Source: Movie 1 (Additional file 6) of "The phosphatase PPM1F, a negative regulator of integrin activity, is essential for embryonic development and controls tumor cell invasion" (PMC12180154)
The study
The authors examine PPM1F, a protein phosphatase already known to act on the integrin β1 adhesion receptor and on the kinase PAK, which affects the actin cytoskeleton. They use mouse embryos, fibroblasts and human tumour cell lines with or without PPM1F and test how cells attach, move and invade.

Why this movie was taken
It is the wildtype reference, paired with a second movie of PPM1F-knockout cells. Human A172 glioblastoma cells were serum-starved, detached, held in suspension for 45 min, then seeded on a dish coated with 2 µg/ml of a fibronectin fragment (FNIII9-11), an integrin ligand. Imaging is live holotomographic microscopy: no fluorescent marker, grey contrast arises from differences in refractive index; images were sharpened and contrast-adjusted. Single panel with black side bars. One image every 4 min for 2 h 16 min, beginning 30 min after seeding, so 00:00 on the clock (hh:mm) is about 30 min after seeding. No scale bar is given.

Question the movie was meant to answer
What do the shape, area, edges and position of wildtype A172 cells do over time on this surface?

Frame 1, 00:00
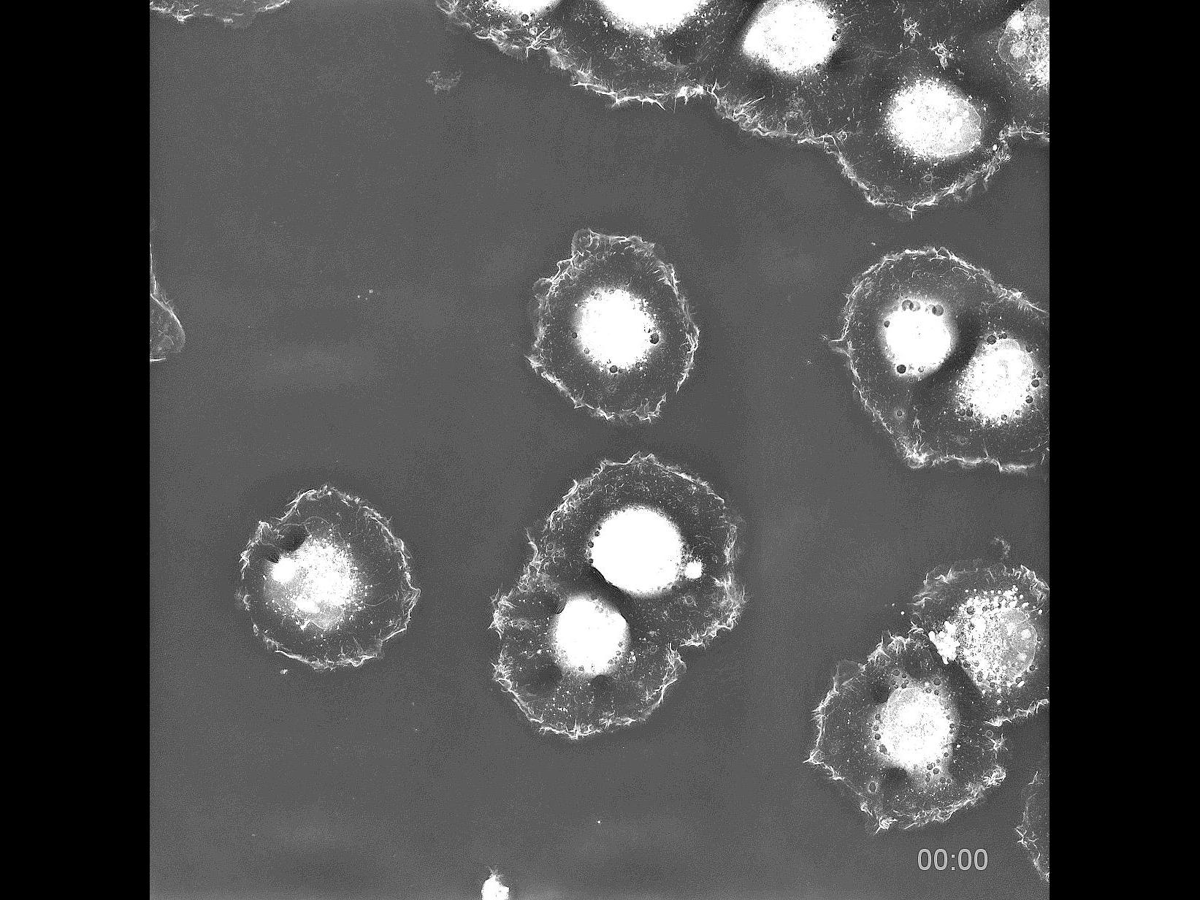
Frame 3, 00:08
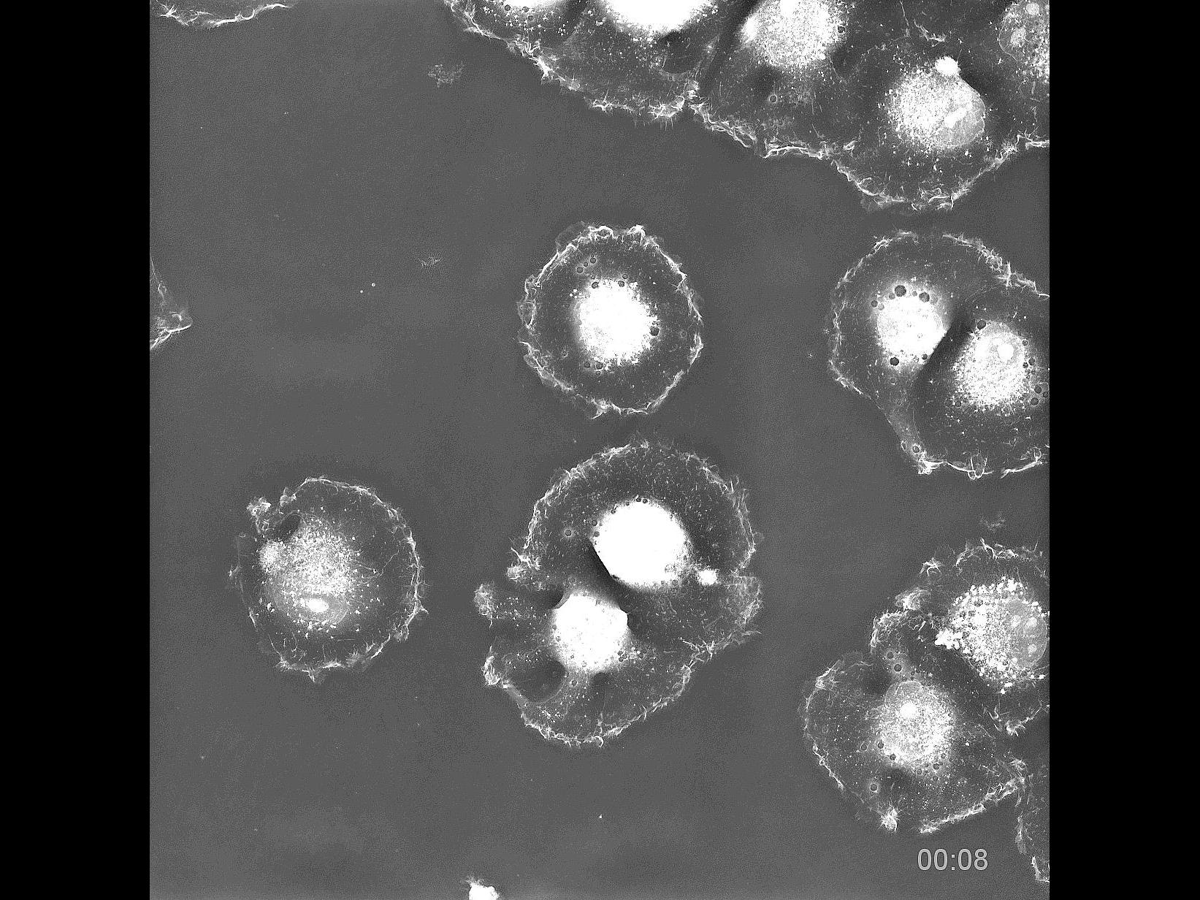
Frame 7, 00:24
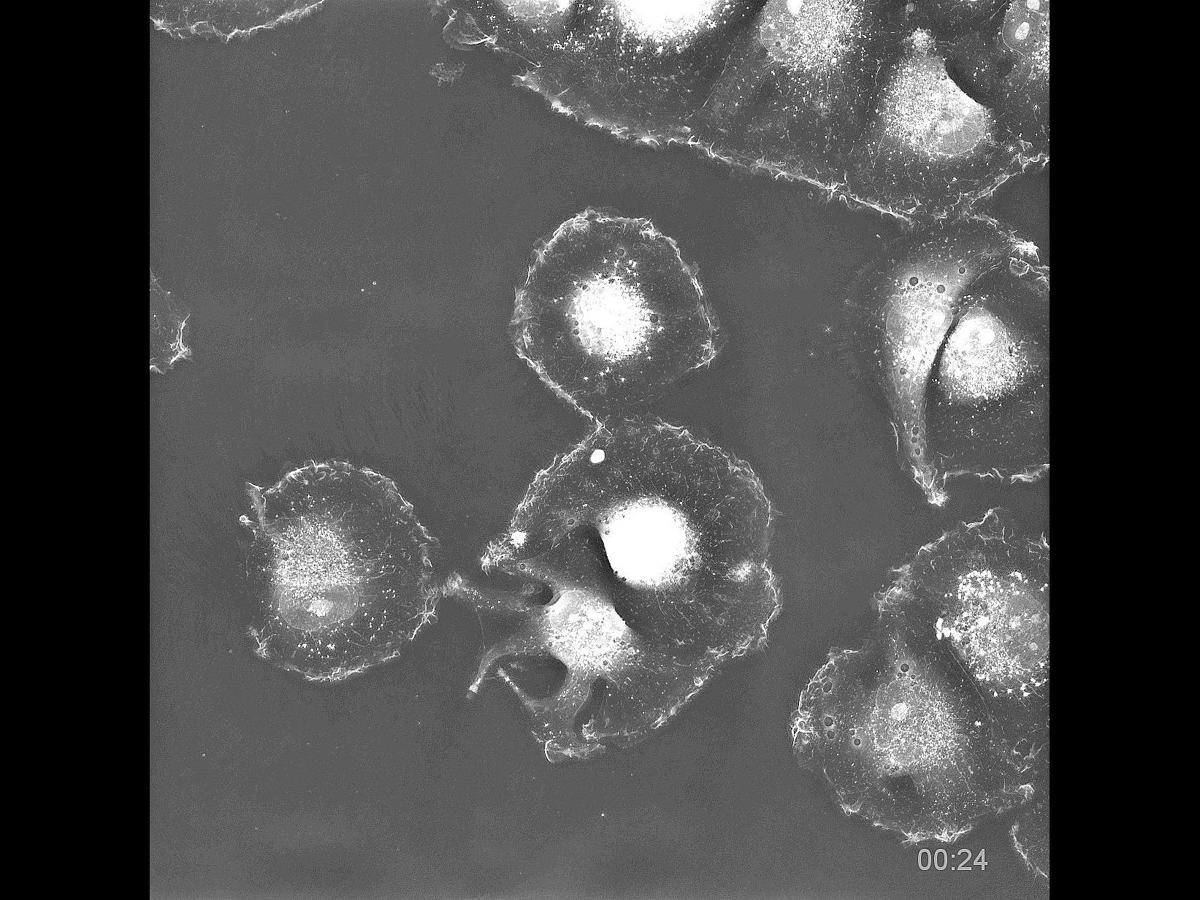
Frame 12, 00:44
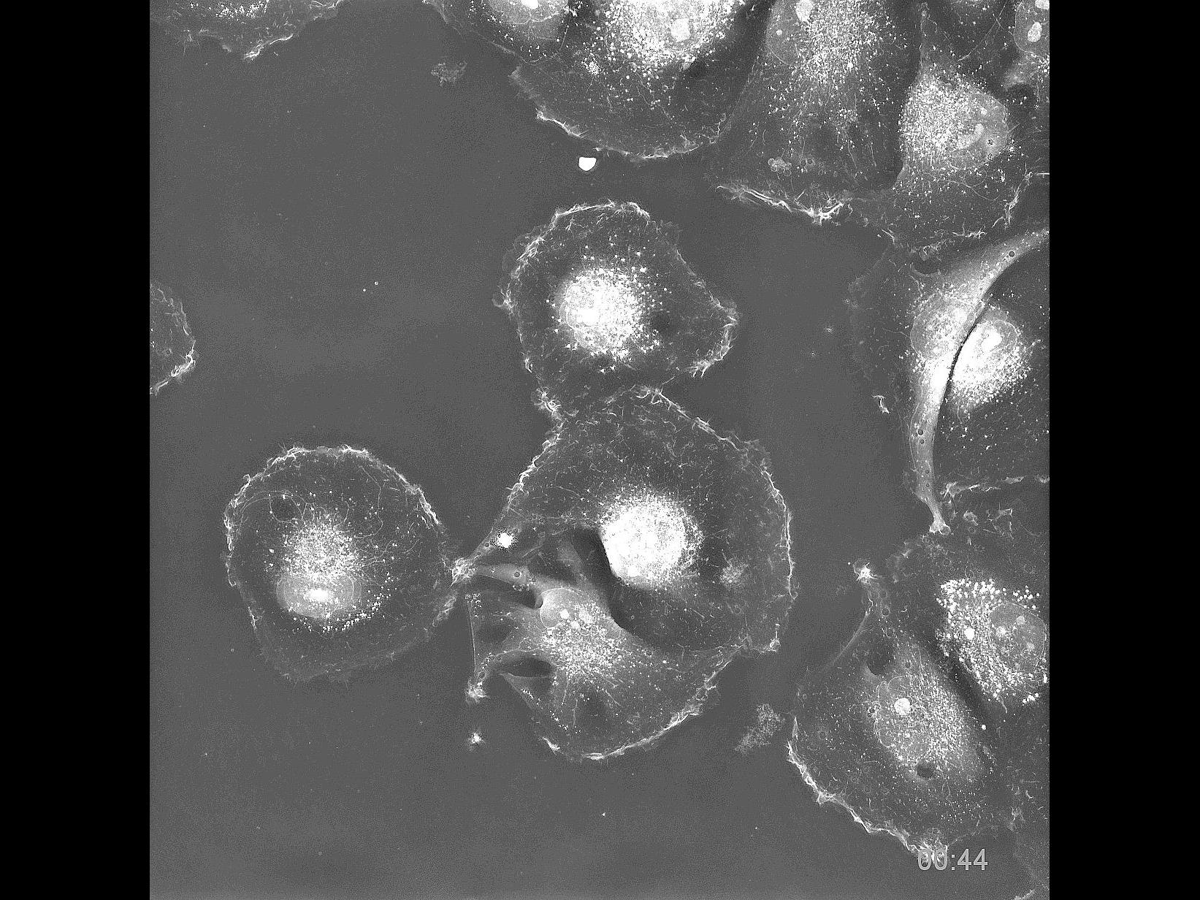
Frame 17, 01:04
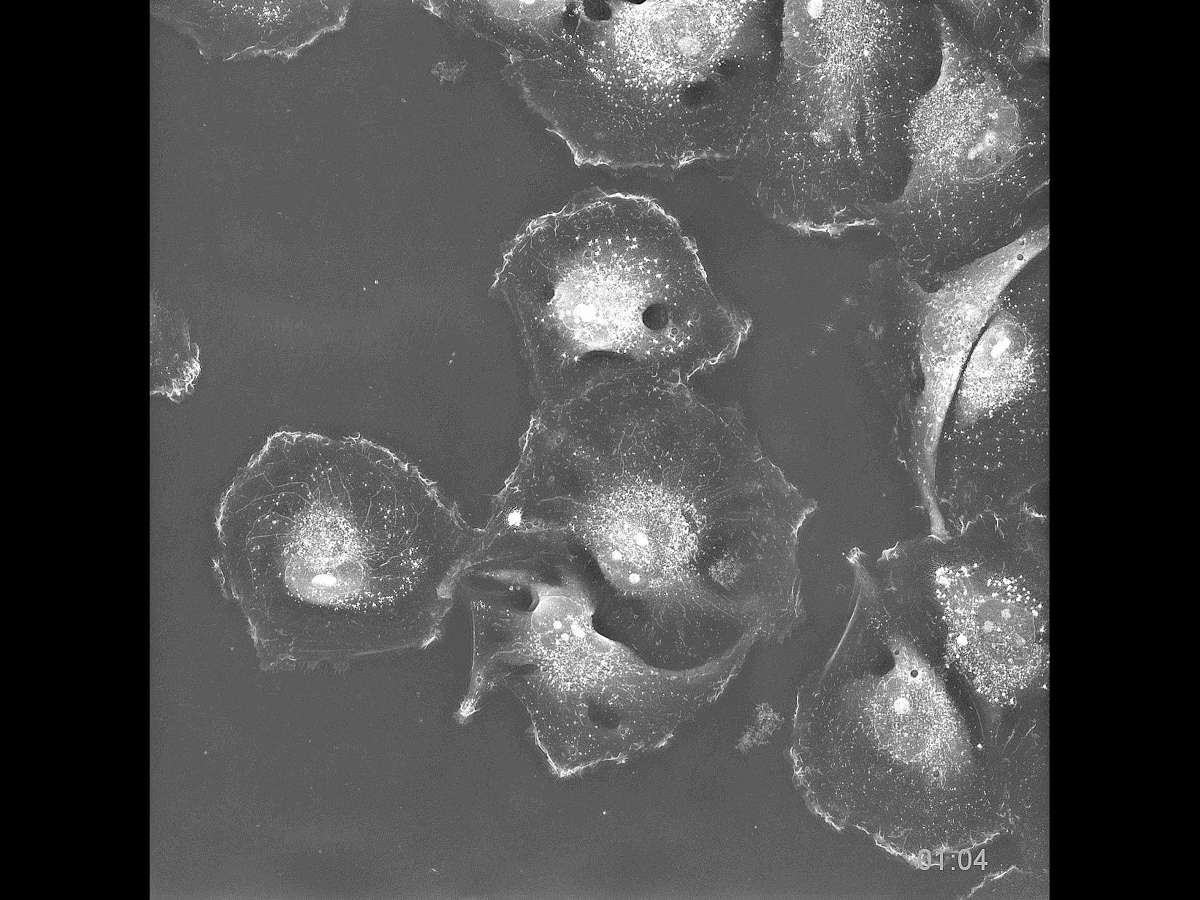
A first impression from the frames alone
Footprint growth and flattening of the cell body are uncoupled. Seen: the leftmost and lower-right cells resolve their nuclei by about 00:12 to 00:24 while still modest in area. The larger central cell gains a much wider lamella by 00:36 yet keeps a saturated centre, which resolves only between 00:44 and 01:04. The upper isolated cell keeps a bright, thick centre much longer. Established: lamellipodial extension depends on actin assembly and adhesion, whereas nuclear and cortical flattening also depend on cortical tension and actin over the nucleus. Inference: two processes with separate timing operate within wildtype cells, so a thick centre in knockout cells need not mean failed edge spreading.

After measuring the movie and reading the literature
Cell centres flatten at different times while spreading
Five spreading tumour cells that covered almost the same area when filming began lost their bright, thick-looking centres at very different times, over about 45 minutes, but the clipped display and unknown cell sizes and starting times mean that this does not show two separately timed processes.

The tests that would settle this (cell and nuclear height from unclipped tomograms, cell volume or DNA content, myosin or LINC perturbation) cannot be run on this movie. The observation stands; its cause is untested.

In five of five measurable wildtype cells, the reported order is correct. At the start they cover nearly the same area, 26.0-26.9 thousand pixels, but two centres are already only 55-59% saturated while three are 99-100% saturated. Half-clearing comes at about 1, 1, 16, 43 and 44 minutes, at areas from 26 to 49 thousand pixels. The early, middle and late grouping survives six choices of disc size and grey limit, though the upper cell's time ranges from 37 to 96 minutes. The larger central cell gains 69% in area while its centre stays saturated, then clears within 24 minutes as area rises 16%. The leftmost cell clears first and keeps growing. Clearing is not one-way: two of five cells brighten again temporarily. Focus, drift and display gain are unlikely causes.

Two separately timed processes do not follow. Centres are clipped at the top of the grey scale, so steady thinning could look like a plateau followed by a collapse. Grey level is refractive-index contrast, not height. I favour, at about 50%, ordinary spreading in cells of different size and starting time. Dividing area by initial core area brings three of five cells together, at 8.3-9.3, but the other two stay at 6.1-6.5. That scaling is weak evidence: random reassignment of core sizes does as well in 7-12% of cases, and a 15% shift of the border between the two touching cells could undo it. In the leftmost cell, area and saturation are unrelated, and step changes do not correlate significantly in any of four cells tested.

In the knockout movie, three of five cells keep saturated centres and small footprints. Two of five, both cut by the frame, suggest a mismatch of area and centre. The warning about thick knockout centres is fair but does not touch the authors' claim, which rests on covered area.

The source text, figures and supplements examined contain no height or per-cell timing. The nearest work, a review of nuclear flattening in spreading fibroblasts, describes height following area to a flat limit without needing myosin or LINC; another paper reports coupled cell and nuclear areas, and heterogeneous spreading is known. What remains new is a small description of variable clearing in five A172 cells.

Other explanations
(a) Two separately timed processes (first reader): about 20%. For: L and R remain outliers; C's area rose 69% with core width down only 11%; no step-by-step link. Against: clipping hides any fall in height before 00:32; published work finds that nuclear flattening follows spreading. Untested here.
(b) Differences in refractive index or organelle packing rather than height: about 15%. For: grey level is refractive-index contrast; granules and vacuoles differ between cells. Against: nuclear outlines and nucleoli emerge and the core edge becomes diffuse.
(c) Neighbour contact: about 10%. For: U re-brightens while touching C. Against: R has a neighbour and clears first.
(d) Focus, drift or gain: under 5%. Cells in the same frame differ; background and rim contrast are stable.

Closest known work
Nearest: PMC8730821 (opened), a review of nuclear flattening in spreading fibroblasts: nuclear height follows a universal dependence on spreading area up to a flat limit, then is insensitive to area; flattening is early, at constant volume, and does not need actomyosin activity or LINC if spreading proceeds. Same: flat centre with further area growth (L, R). Differs: measured heights, against clipped brightness here; C looks late rather than early.
PMC4177564 (opened): cell and nuclear projected areas stay coupled during live spreading and many perturbations; credits stress-fibre compression.
PMC7463699 (opened): quantitative phase imaging of spreading fibroblasts; high central mass density, then flattening.
PMC6310885 (opened): large cell-to-cell heterogeneity in spreading kinetics.
Left as new: only a five-cell description in A172 of central clearing spread over about 45 min at raw areas differing 1.8-fold.

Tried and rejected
Automatic watershed for R failed (merges with cut cells), so hand polygons were used on two frames, with its later area extrapolated; R's A/max printed in a check is therefore meaningless and is not used. Nuclear area as a size proxy was dropped as outlines are unclear. Dry mass was not attempted on a clipped, sharpened display. Core area to the power 1.5 gave CV 0.19, no better. Contour area for cut KO cells was unreliable, so free radius was used. My first draft leaned on size scaling; the shuffle and border tests do not establish it, so I lowered its probability from 65% to 50%.

